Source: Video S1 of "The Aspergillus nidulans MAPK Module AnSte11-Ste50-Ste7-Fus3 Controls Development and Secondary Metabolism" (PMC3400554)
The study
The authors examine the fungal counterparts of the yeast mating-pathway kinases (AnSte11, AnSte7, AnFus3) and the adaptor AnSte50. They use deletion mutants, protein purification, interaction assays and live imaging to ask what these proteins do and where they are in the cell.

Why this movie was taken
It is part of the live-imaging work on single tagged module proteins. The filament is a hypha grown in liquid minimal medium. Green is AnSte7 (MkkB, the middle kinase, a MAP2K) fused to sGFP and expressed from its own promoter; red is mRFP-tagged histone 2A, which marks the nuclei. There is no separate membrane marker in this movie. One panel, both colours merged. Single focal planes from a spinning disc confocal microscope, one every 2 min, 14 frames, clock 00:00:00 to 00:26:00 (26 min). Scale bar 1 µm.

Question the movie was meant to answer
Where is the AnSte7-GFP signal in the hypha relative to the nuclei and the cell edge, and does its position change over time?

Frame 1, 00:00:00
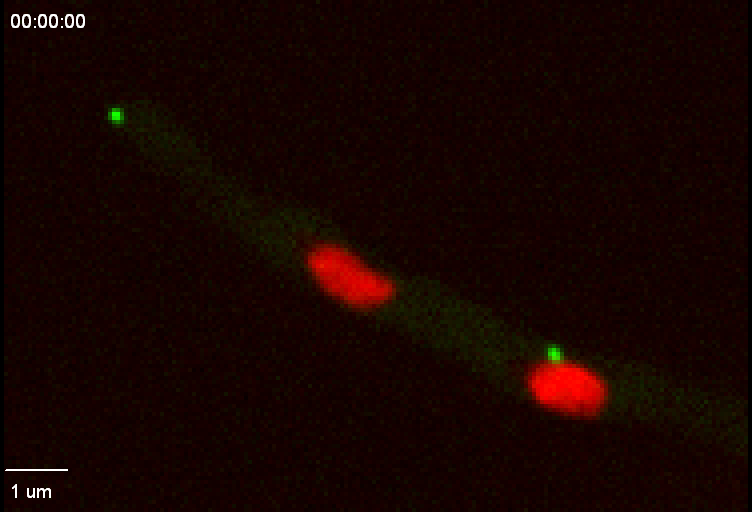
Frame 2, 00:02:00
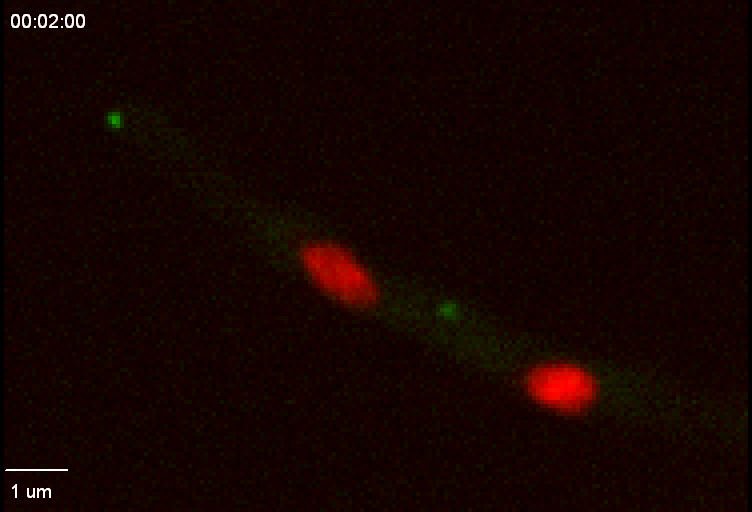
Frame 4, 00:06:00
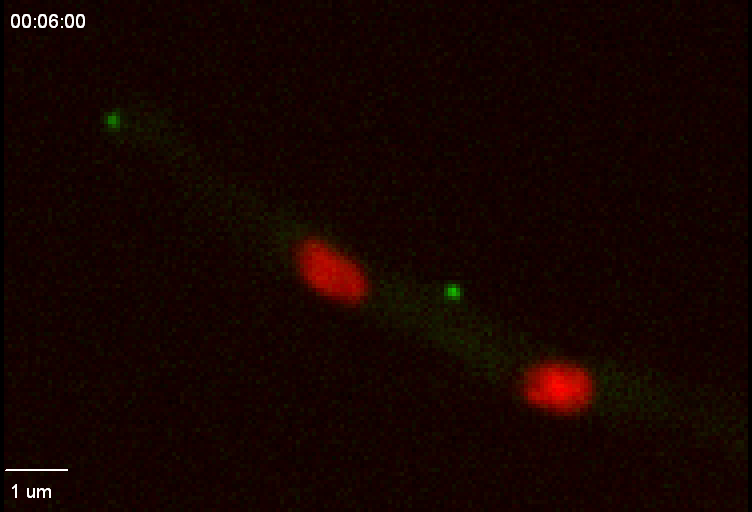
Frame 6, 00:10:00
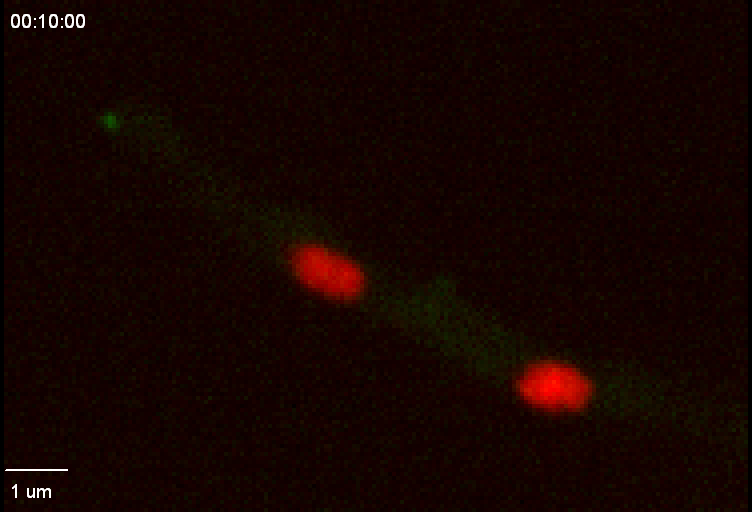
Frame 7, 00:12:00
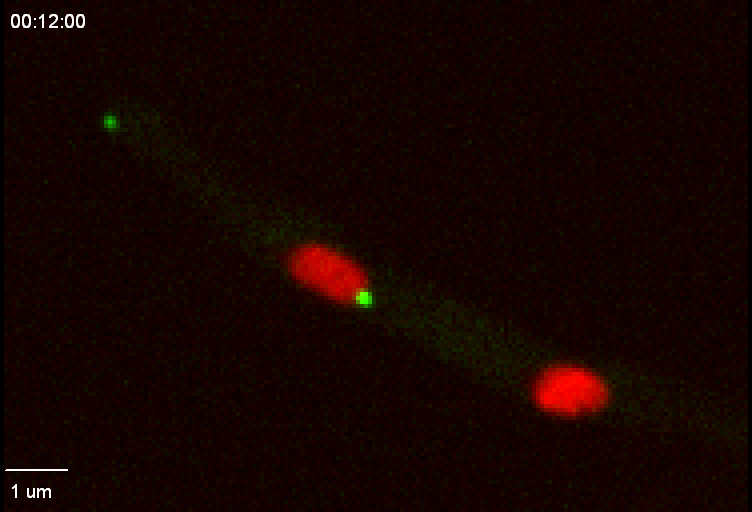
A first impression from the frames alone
AnSte7 punctum keeps to one axial position near the internuclear midpoint while changing flank. Seen: from 2 to 10 min the punctum (at 10 min only a faint bulge) stays within about half a micrometre along the hyphal axis, by eye, close to the midpoint between the two nuclear centres. It moves mainly across the hypha: first flank, opposite flank, then the first flank again. The notes describe the flank switches and little net advance but not this midpoint position. Inference: free diffusion in a tube should explore the axis at least as readily as the width. Confinement to one cross-section therefore suggests a transverse structure, such as a cortical band, a presumptive septation site, an endomembrane ring, or a particle circling the cortex. Different points of one ring coming into focus would look like a single jumping particle. With five frames and one hypha, chance is not excluded.

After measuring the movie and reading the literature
Kinase spot lingers at cell edge between nuclei
In one fungal filament, a glowing kinase spot moving between two nuclei rested at the cell edge for about four minutes, a brief membrane touch the authors already describe, and nothing in this movie shows a ring or a special midpoint site.

This is 1 spot in 1 hypha. The tests that would decide the first reader's idea, z-stacks with septum or membrane markers, cannot be run on these files, so the cause of the pause is untested.

Seen: in frames 2-6, 5 of 5 positions lie near the middle of the internuclear segment, at 0.46, 0.55, 0.46, 0.46 and 0.43 of its length. Axial range is 29.5 px, transverse 45.7 px. The axial statement holds, although frame 6 is close to background.

The flank switching does not hold. Frame 2 is inside the hypha. Frame 3 is only 9 px past the midline, with a half-width of 22 px. Frames 4-6 are one stop at one edge, moving 7 px axially and 4 px across. Only two steps are informative, and one of them is as axial as transverse. Focus fell in the same frames, which helps to explain the fading, but not frame 3's brightness.

Is there a transverse structure? The S5 septum stands 15.2 counts above its surroundings by the axial-profile measure; the S1 midpoint gives at most 1.3 in frames 7-14. Frame 1 has a 5.1-count excess that is absent later. No septum appears, but a band without AnSte7 is not excluded.

Two results went against my first reading. In a simulated tube of the measured half-width, free diffusion yields such a window in only 0.2-2.4% of runs, rising to 14.6% in a 42 px tube; my earlier wider tube was too generous. These are post hoc frequencies, but plain diffusion is a weak account, and an edge stop fits better. And in S6 one complex spot stays near mid-segment, at about 0.58 early and 0.44 late. It keeps to one flank, and other spots there rest beside nuclei. In S2-S5, 0 of 16 windows had transverse range above axial.

The path is the authors' own: the spot leaves one nucleus, shortly touches the membrane in a zigzag, and sticks to the next. Fig 9A plots six frames of it, and the Methods count signals at or beyond the silhouette as membrane. Figs 6, 7 and 8 show membrane spots in fixed-time images; Fig S5 adds none on movement. The nearest paper is the source itself; later passages on module proteins place them at membrane, tips and septa.

What remains is one stop near one midpoint. Micrometre values may be about 2.2-fold low, as movie and figure bars disagree, so fractions are safer.

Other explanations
1. Pre-septal band or ring at the midpoint, about 5%. For: MyoB strings appear between nuclei and septa form roughly equidistant from them (PMC3281053); AnSte11-Ste7 marks septa; one S6 spot persists near mid-segment. Against: the septum in S5 gives 15.2 counts excess (residual SD 0.58; 6.9 in the weakest of 11 single frames scored), while S1 midpoint sites in frames 7-14 give -0.1 to 1.3 (SD 0.29-0.41). Adverse to me: some S1 values are about 3-4 SD though small, and frame 1 has a 5.1-count excess (SD 0.99). No septum or branch is seen; needed marker imaging and longer follow-up cannot be run.
2. One particle circling the cortex, about 6%. For: edge and inside positions with brightness partly independent of the tip. Against: only two informative steps; needs z-stacks, not available.
3. Free diffusion and window choice. Frequency of a similar five-frame window (axial at most 30 px, transverse at least 45 px) in eight-frame tracks: 0.2-2.4% for radius 28 px (measured half-width), 0.6-7.3% for 33 px, 0.9-14.6% for 42 px; with the midpoint condition 0-1.7%. My first run used a 38 px radius and a 40 px threshold and gave 0.2-18%, which was too generous. All are post hoc and not P values.
4. Pure focus artefact, about 2%: explains dimming, not sideways position.
5. Endomembrane cargo, about 2%: no marker, untested.

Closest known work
Nearest: PMC3400554, the source (passages and figures opened). Same spot, internuclear transit and membrane touch. Left as new: only that the path positions fall near the internuclear midpoint, in 1 spot.
PMC6224500 (passages opened): A. nidulans module proteins and HamE at membrane, tip, septa and nuclear envelope; no pause site in passages read.
PMC7202998 (passages opened): A. flavus MkkB-GFP at septa and tips; no spot tracking in passages read.
PMC4238974 (passages opened): Neurospora MEK-2 puncta require HAM-5, septal signal does not; no midpoint confinement in passages read.
PMC3281053 (passages opened): septation between nuclei; basis of rival 1.
PMC4148197, PMC9882315: search hits only, not opened.

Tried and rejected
Ring or septum test with S5 as positive control: no comparable bar. Lasting bulge: later mean green at the frames 4-6 positions is 3.5-7.9 against about 17 inside, so none. Random-walk null: rerun with a measured radius; chance diffusion became less likely and my earlier 'up to 18%' is withdrawn as the main figure. Cross-movie windows: no repeat, but straight axes were used in bent hyphae and the S2 axis was approximate. S6 was re-measured and gave the one result favouring a mid-segment resting spot. S4 peaks include the scale bar and clock, ignored. Edge estimates beside nuclei in frames 1 and 14 are not used.

